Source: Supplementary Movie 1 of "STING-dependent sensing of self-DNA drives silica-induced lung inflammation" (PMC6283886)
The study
The authors expose mice, human blood cells and cultured mouse immune cells to crystalline silica microparticles, and test how the cells respond and what part DNA sensing plays.

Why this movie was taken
It is one of a pair of live recordings of wild-type mouse bone marrow-derived macrophages, one without silica and one with silica (the in vitro dose in the paper is 250 µg/mL; particles have a median size of about 2.2 µm). The file order and caption match the movie listed as non-exposed macrophages, the control. No label in the frames gives the treatment, so a swap of the two files cannot be excluded. It is a single panel of grey-scale, apparently transmitted-light images, with no fluorescent marker or colour reported. There are 25 frames; the frame interval and total duration are not stated and no clock is printed. Scale bar 100 µm.

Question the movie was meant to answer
How do the shape, behaviour and condition of cultured macrophages compare over time with and without silica?

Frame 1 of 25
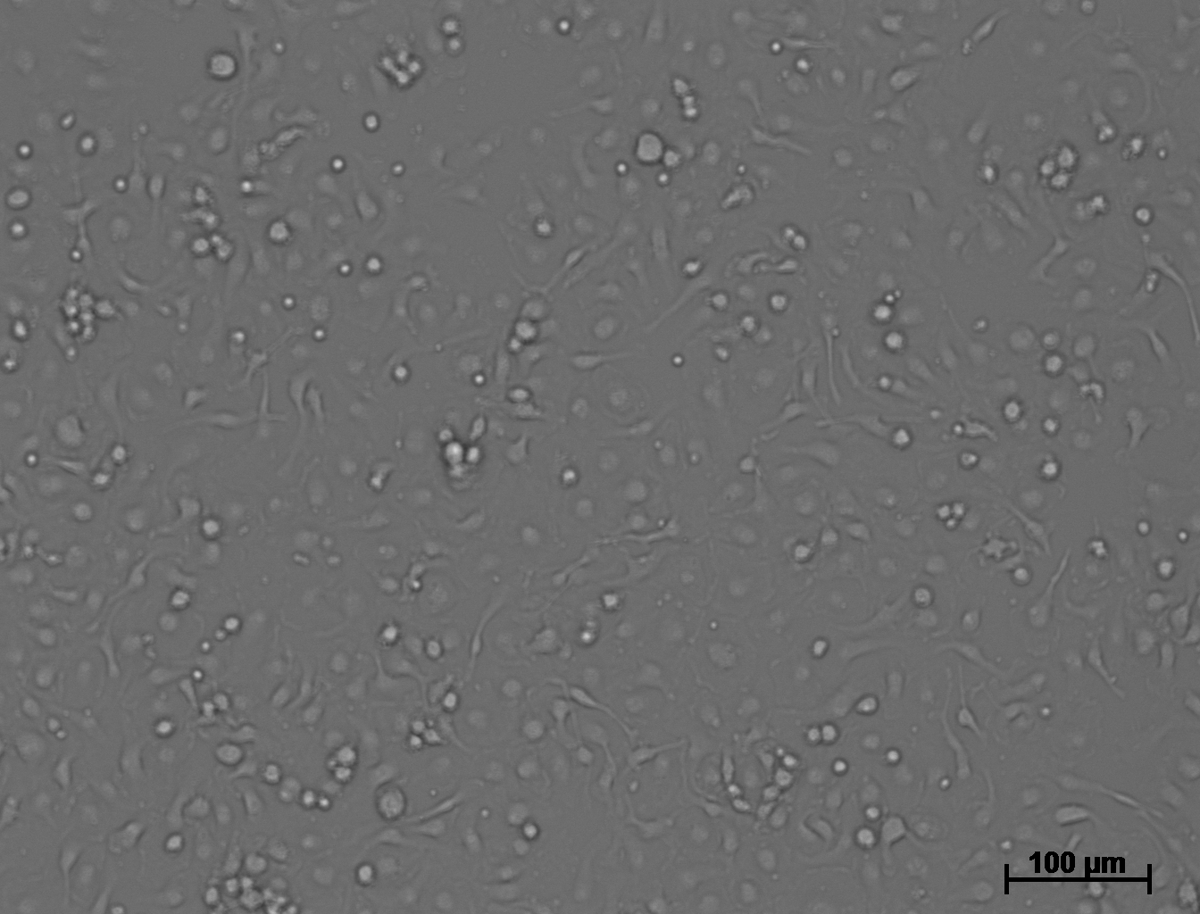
These bone marrow-derived macrophages are sitting as an established adherent culture, most of them anchored to the dish and spread thin. Such cells are grown from marrow progenitors, usually with M-CSF. They grip the substrate through integrins, and actin drives the protrusions with which they crawl, sample their surroundings and engulf particles. The flattest cells barely bend the light and appear as pale discs, while others are polarised into spindles with long, thin processes, a normal mixture for resting macrophages.

Scattered among them are compact, refractile round cells, single or in small grape-like clusters. These could be loosely attached or unspread cells, cells rounding for division, or dying cells; one frame without a viability dye cannot tell.

The paired movies test what silica does to this population. In other work, macrophages engulf crystalline silica, whose lysosomal damage can trigger the NLRP3 inflammasome (PMC9969097); DNA released from damaged cells can then engage sensors such as cGAS–STING. Here there is no scatter of grains. The partner recording is strewn with dark grains and clumps from its first frame, so grains of this size would be visible, and this is the unexposed control. The baseline is therefore a largely spread culture with a rounded minority.

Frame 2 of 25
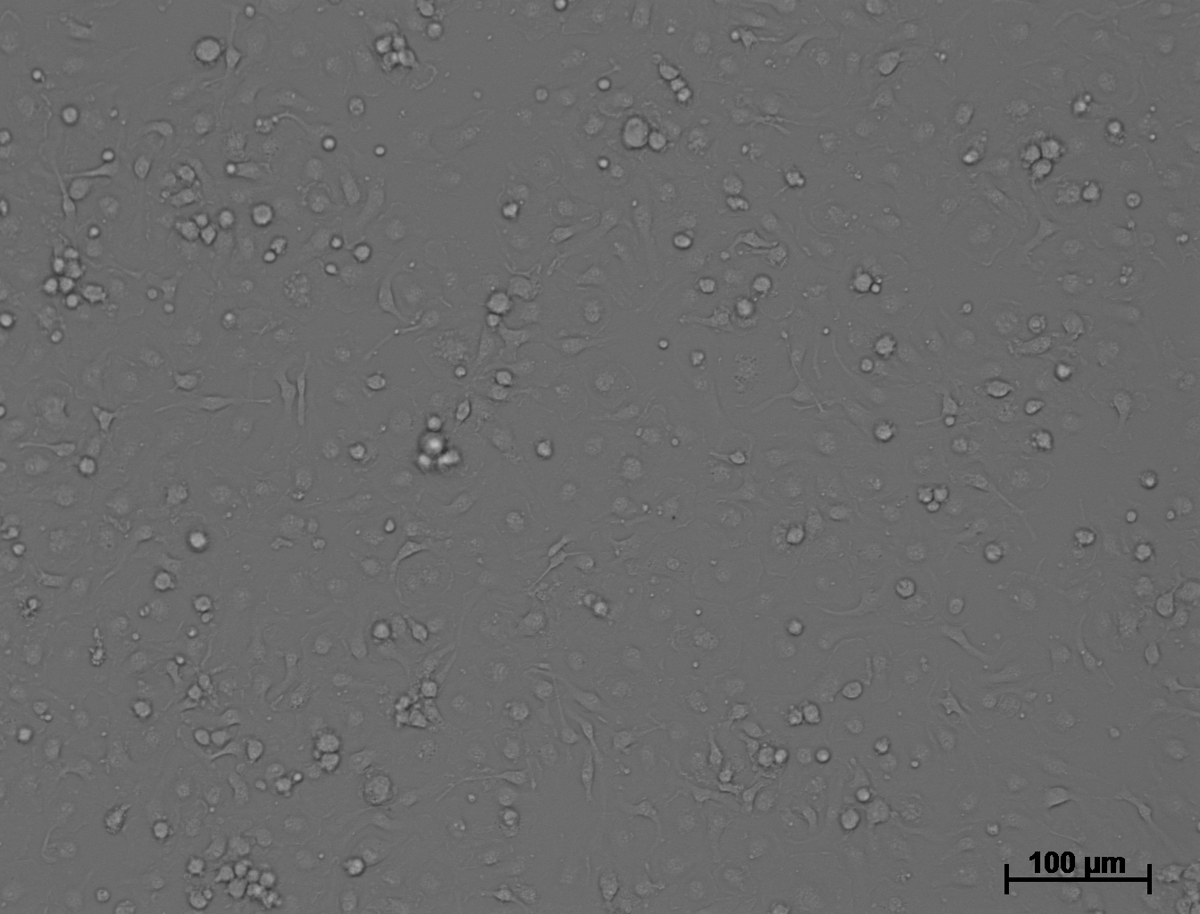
The macrophages are rapidly rearranging: most spread cells have changed shape or place, and some of the elongated cells have drawn in. After stage drift is removed, only about one sixth of the cell-covered area still matches the previous frame. Sharper focus accounts for part of that and hides some thin processes, but the large rounded cells and the main clusters can be recognised while their spread neighbours often cannot. Cycles of actin-driven protrusion and myosin-driven contraction, with adhesions made and released, probably underlie this.

Lower in the field on the left, one long spindle seems to have collapsed into a string of beads lying along its former axis, and a spread cell has become a teardrop with a beaded surface. Blebbing during strong contraction or early apoptosis could each do this, so damage may already affect single cells. Nearby, two adjacent cells lie where a single large oval cell sat. That may be a division, plausible for M-CSF-grown macrophages, though a neighbour moving in would look the same.

Flat cells now show nuclei and granular cytoplasm, probably because focus is sharper; I would not read this as new vacuoles or particle uptake. There is no visible wave of detachment or lysis.

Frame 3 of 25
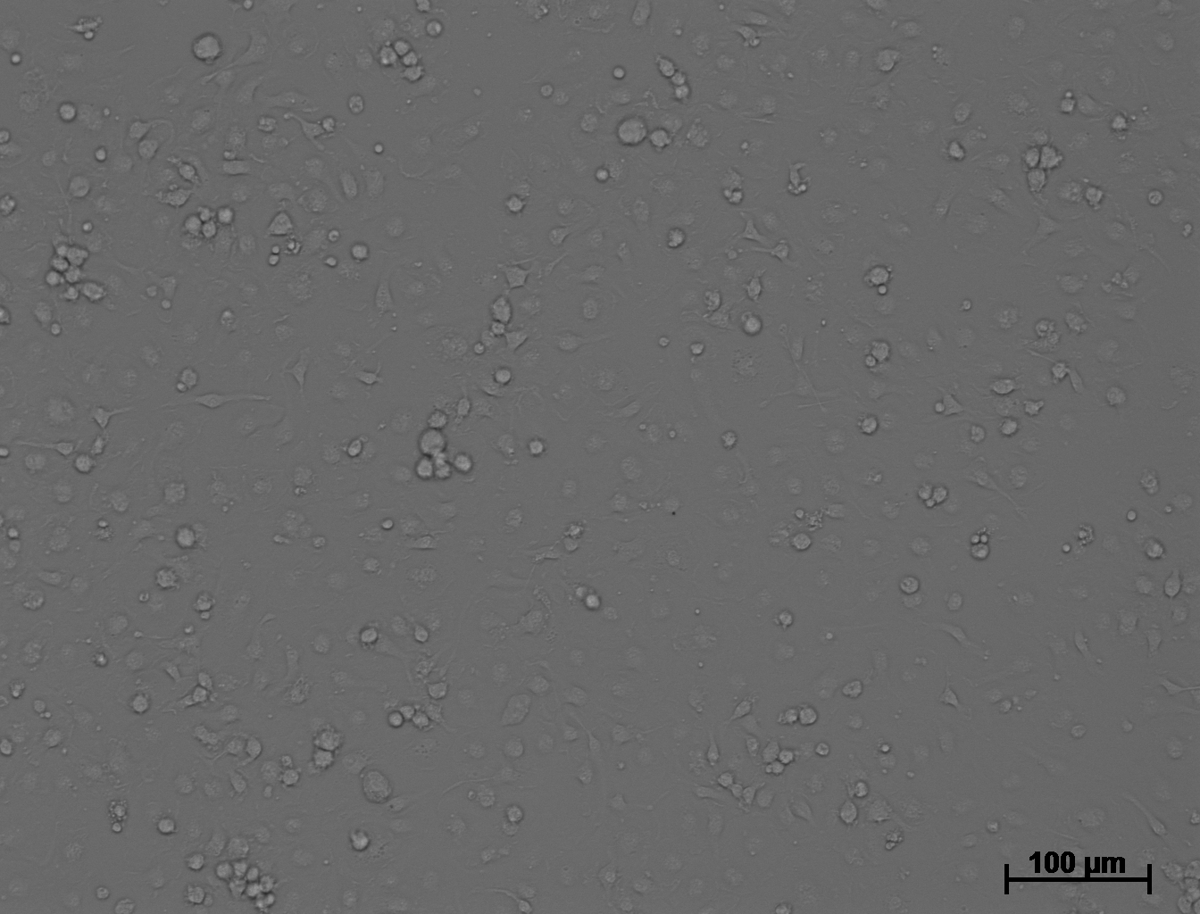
The macrophages keep switching between rounded and spread states in both directions, and the culture as a whole stays attached. Beside a cluster in the upper left, a round cell seems to have become a broader triangular one. Further down, a compact cell has put out several short processes, while an irregular neighbour has drawn in and rounded up. Of two parallel spindle cells, only one still stands out, now with a wider body; the other has probably flattened or crawled away. Yet a long bipolar cell next to them barely changes, so motility varies from cell to cell. Local shifts in adhesion and actomyosin tension probably explain this better than a shared stimulus.

A few compact cells, mainly on the right, now look lobed or broken into small beads. That could be apoptotic blebbing, part of ordinary culture turnover, but ruffling or a small focus change could look similar. I see no spreading wave of lysis.

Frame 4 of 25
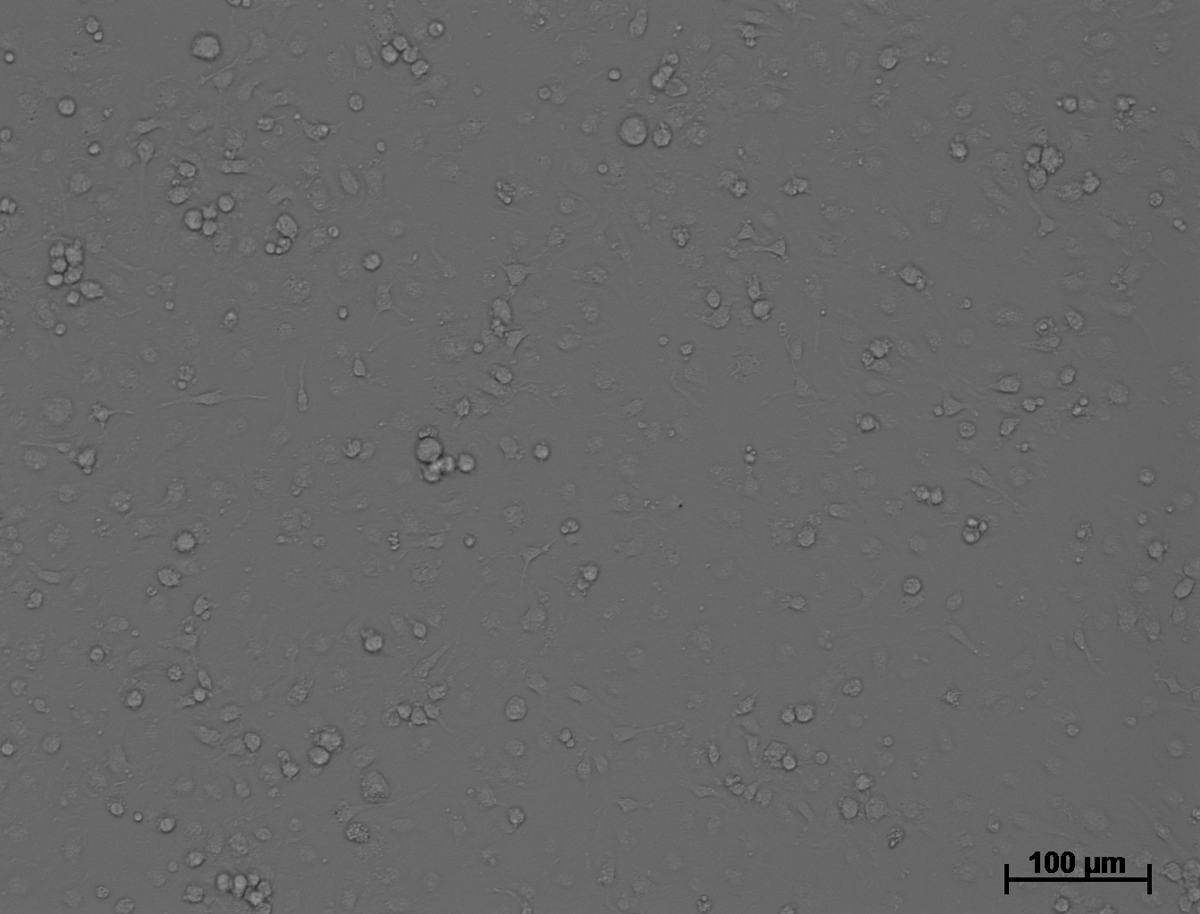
Individual macrophages continue to remodel while the culture stays attached, and between frames over four fifths of the cell-covered area still changes. The cell that had become triangular beside the upper-left cluster is now oval and compact again, as expected if adhesion and actomyosin contraction keep trading dominance. In the lower left, one of two neighbouring spread cells has drawn into a compact body, while the long bipolar cell above still holds its shape.

Beaded surfaces change too. A cell near the lower-left edge that was ringed by small beads is now compact, with a separate small round body lying beside it. Its blebs may have been retracted, or part of the cell may have been shed; it has not re-spread, so this does not yet argue against apoptosis. Elsewhere, a compact cell has become broader and coarsely granular, and several round cells near the centre now look lobed or have small beads in their place. Some may be dying, but frame-to-frame identity is uncertain and no viability marker was used. In this unexposed culture, such scattered turnover is the background against which silica should be judged.

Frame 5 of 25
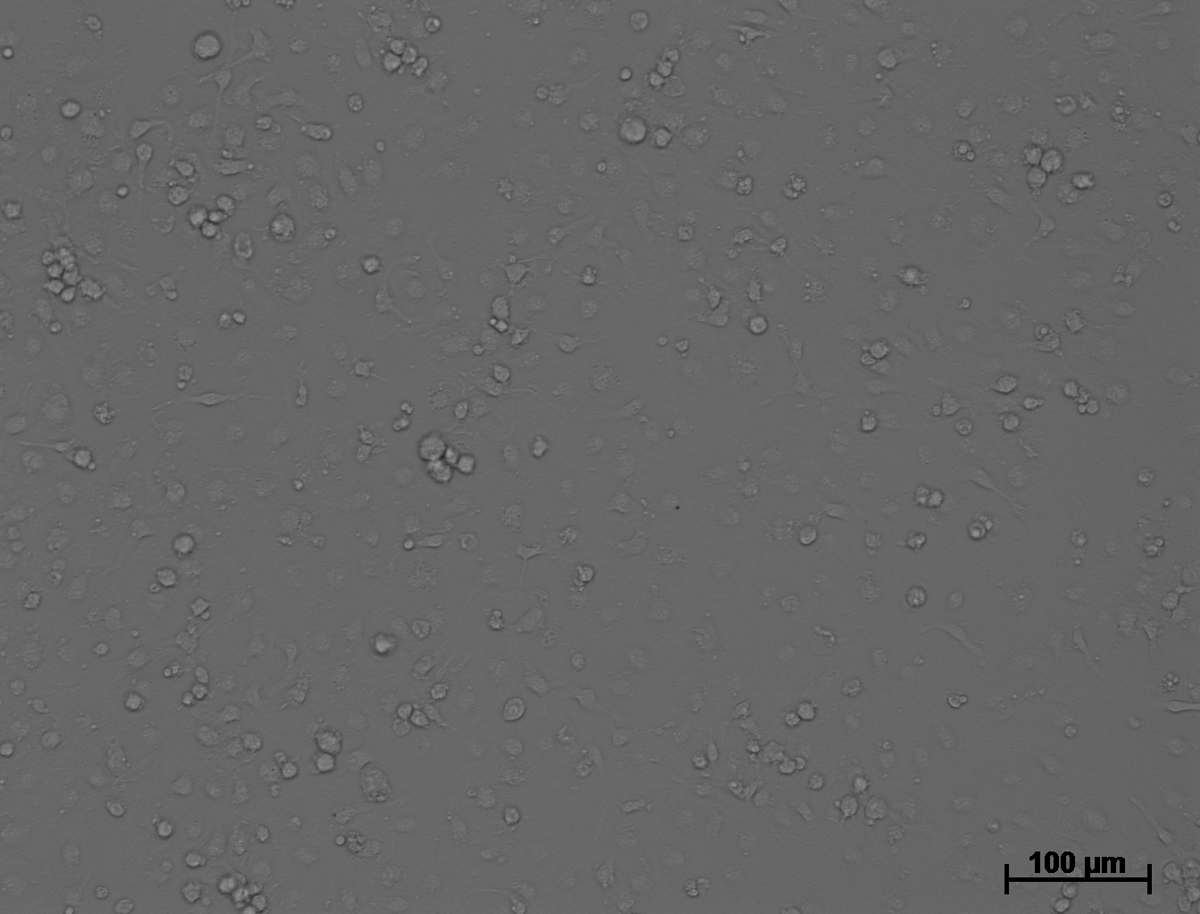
The macrophages keep changing shape one by one, and the culture as a whole stays anchored and spread. The clearest change is in a star-shaped cell at the left, beside the long bipolar cell: it has lost its processes and become a compact, beaded body. Actomyosin contraction after adhesion release could produce this, with blebs where membrane lifts off the cortex, but early apoptosis looks much the same; whether the cell re-spreads would help separate them.

A tapered cell to the right of the bipolar cell does the reverse, putting out several short points, probably through new actin-driven protrusion. The bipolar cell and its short spindle neighbour barely change.

Between them and the upper-left cluster, two small round bodies lie where one compact cell sat. Division, a cell arriving or fragmentation could each explain this. Another small round pair now stands out above the large central cluster, perhaps from rounding up or settling. No coordinated loss of attachment follows.

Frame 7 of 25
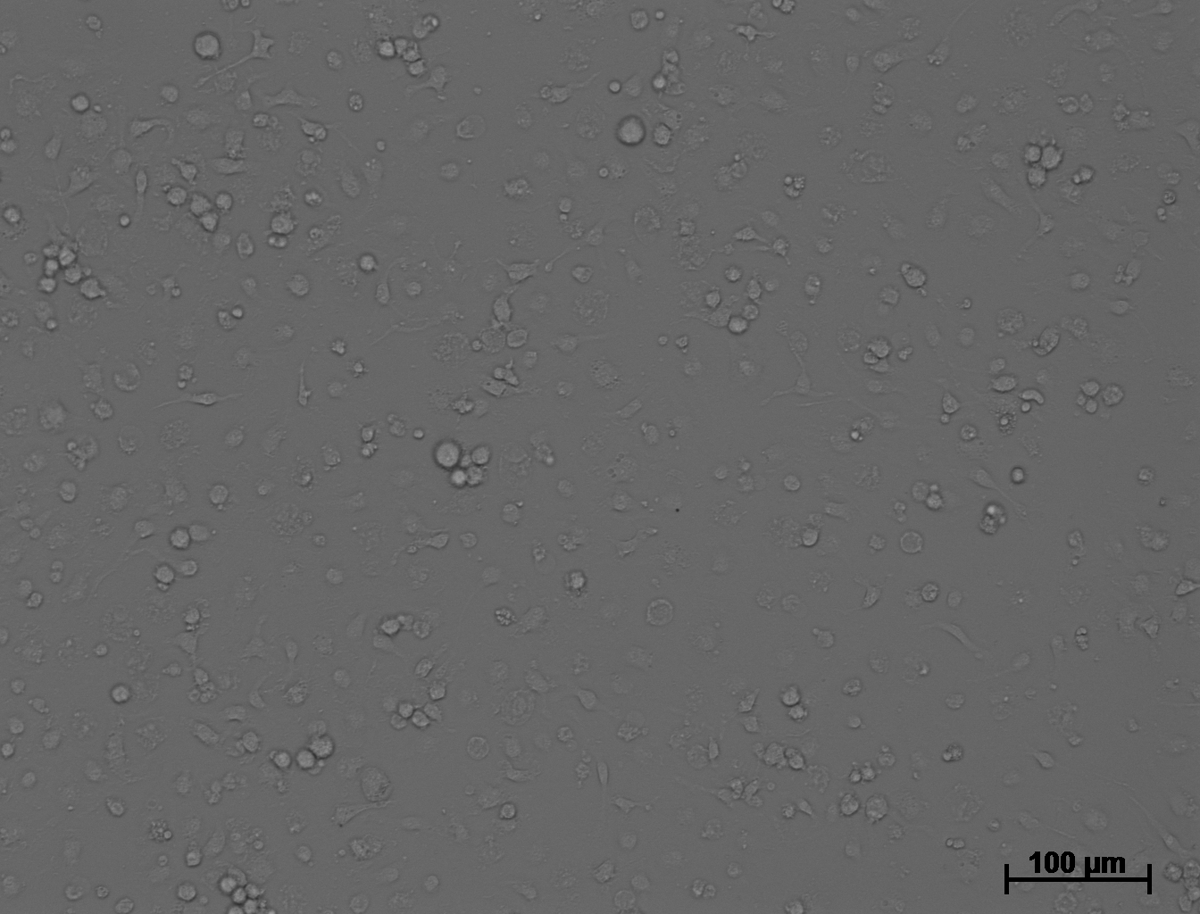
The macrophages are still cycling through contraction and protrusion, and some loosely held cells slide around their neighbours. The beaded cell left of the long bipolar cell gathers into a rounded, granular, lobed body with one bead on its flank, then looks the same in the next frame. It has put out no process, so this is not evidence of recovery; contraction with blebs and a dying cell settling into a fixed shape both fit. Among three rounded cells at the lower left, one has slid about a cell's width around its partner, so they now form a row. Weak or short-lived adhesions would allow this.

Right of centre, irregular cells have rounded up in a loose group. In the large central cluster, two bodies lie where one lower cell sat, by division or rearrangement. Further right, a rounded cell has become more lobed and refractile, perhaps through apoptotic blebbing. Above the left end of the bipolar cell, a flat cell now shows a crescent of granules inside a thin round rim, perhaps the first sign of a cell swelling as its membrane fails. The bipolar cell itself has drawn in its processes by roughly a quarter. These changes remain scattered, without culture-wide detachment or lysis.

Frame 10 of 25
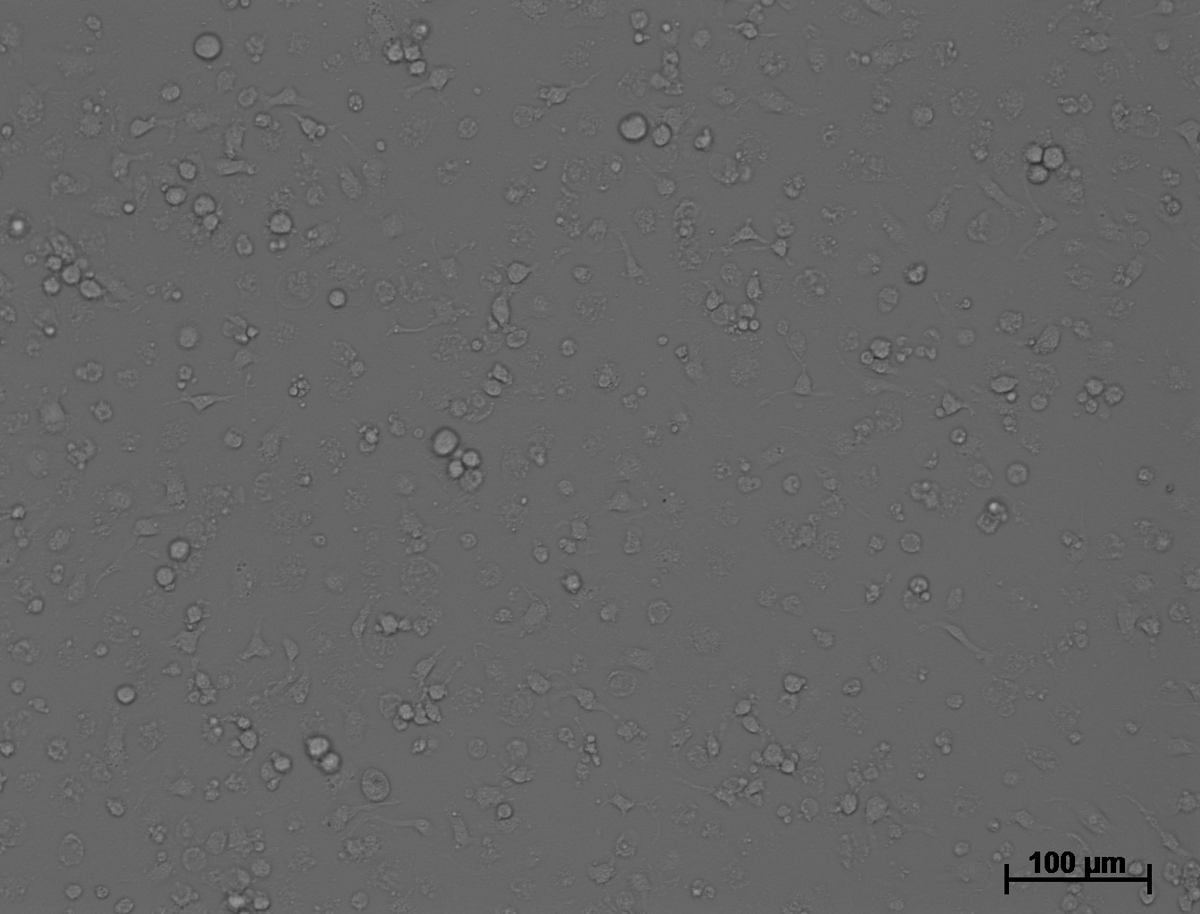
Two ways of dying now seem to show in single macrophages: some elongated cells break into beads, and some flat cells balloon. The short spindle beside the bipolar cell widens, draws its body to one end and becomes a small group of beads. Below the central cluster, another elongated cell becomes beaded sooner, then leaves only a faint remnant. Loss of adhesion, strong actomyosin contraction and fragmentation would fit apoptosis.

In contrast, a flat cell below the upper-left cluster is surrounded, within one frame, by a smooth, thin-walled blister about 28 µm across, while its granular centre stays in place; other flat cells gain similar rims. Osmotic swelling as the membrane loses integrity would explain this. In other work, macrophages dying by pyroptosis stop moving and swell rounded membrane extrusions once gasdermin pores open (PMC5682879), but nothing here identifies that pathway.

A star-shaped cell near the upper-left cluster loses its long process, while right of centre a triangular cell extends processes. The rounded pair at the lower left swivels but stays together as its third partner separates. The bipolar cell survives with a wider body and shorter processes. About half of the cell-covered area is now unchanged between frames, so the culture is becoming quieter.

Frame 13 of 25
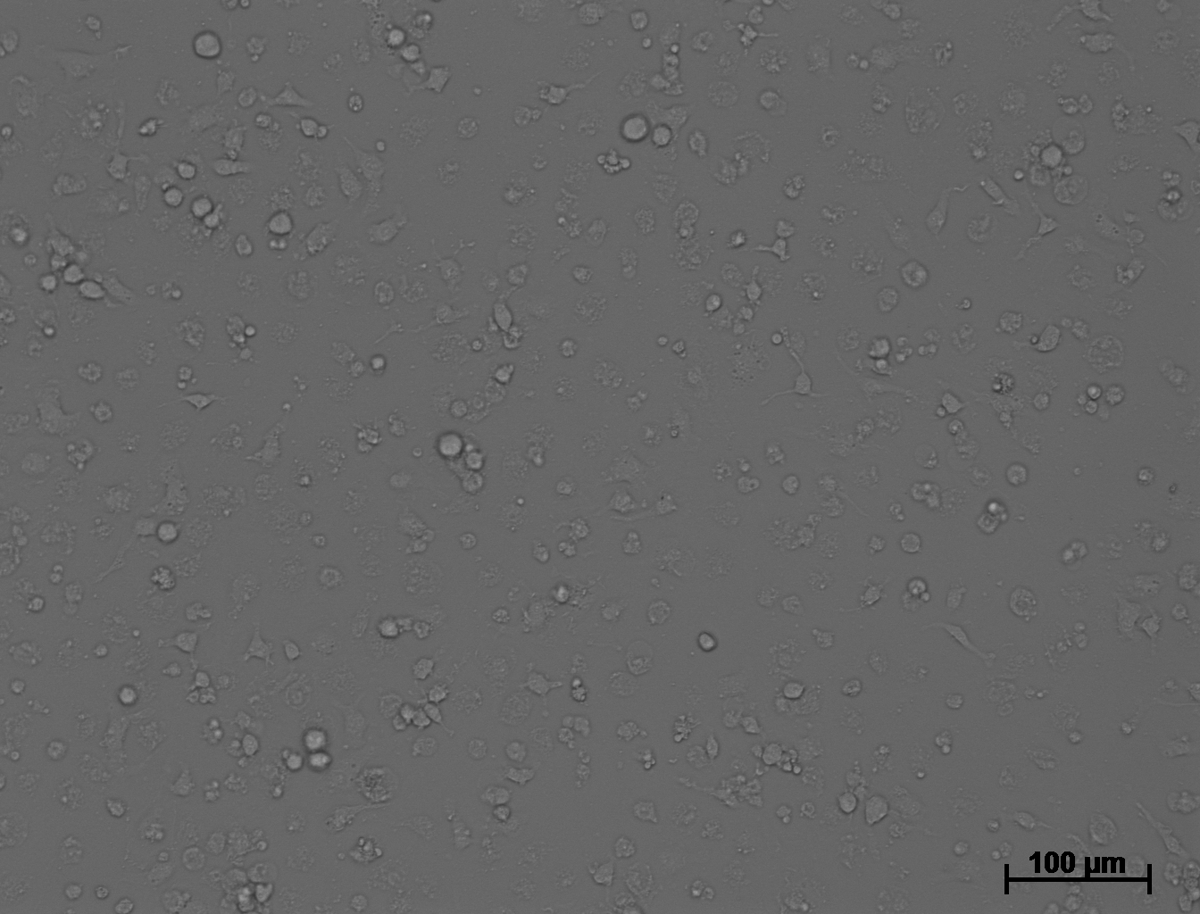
More macrophages now collapse into beads or swell into granular, thin-rimmed bodies, so death looks like a real part of this culture, though it still strikes one cell at a time. The bead cluster left by the short spindle beside the bipolar cell loosens and dwindles to a few separated specks instead of re-spreading, which favours fragmentation over reversible blebbing.

To the right of centre, a compact oval cell becomes coarsely beaded. In the last step, a polygonal cell below centre shrinks to a few dense beads. A large round cell near the lower left does something different: it first contracts and flattens again, then abruptly loses its refractile edge and becomes a wider, coarsely granular disc that stays whole. That fits sudden membrane failure better than apoptotic fragmentation, although abrupt spreading is possible.

In the upper-right trio only one refractile body remains, beside pale granular cells, one of them enlarged with a thin rim; swelling is more likely than spreading for that one. The lower-left pair keeps pivoting and its third partner rejoins it, so some rounded cells still move. The bipolar cell's processes change little, then shorten. About six tenths of the cell-covered area is unchanged between frames. All this occurs without silica.

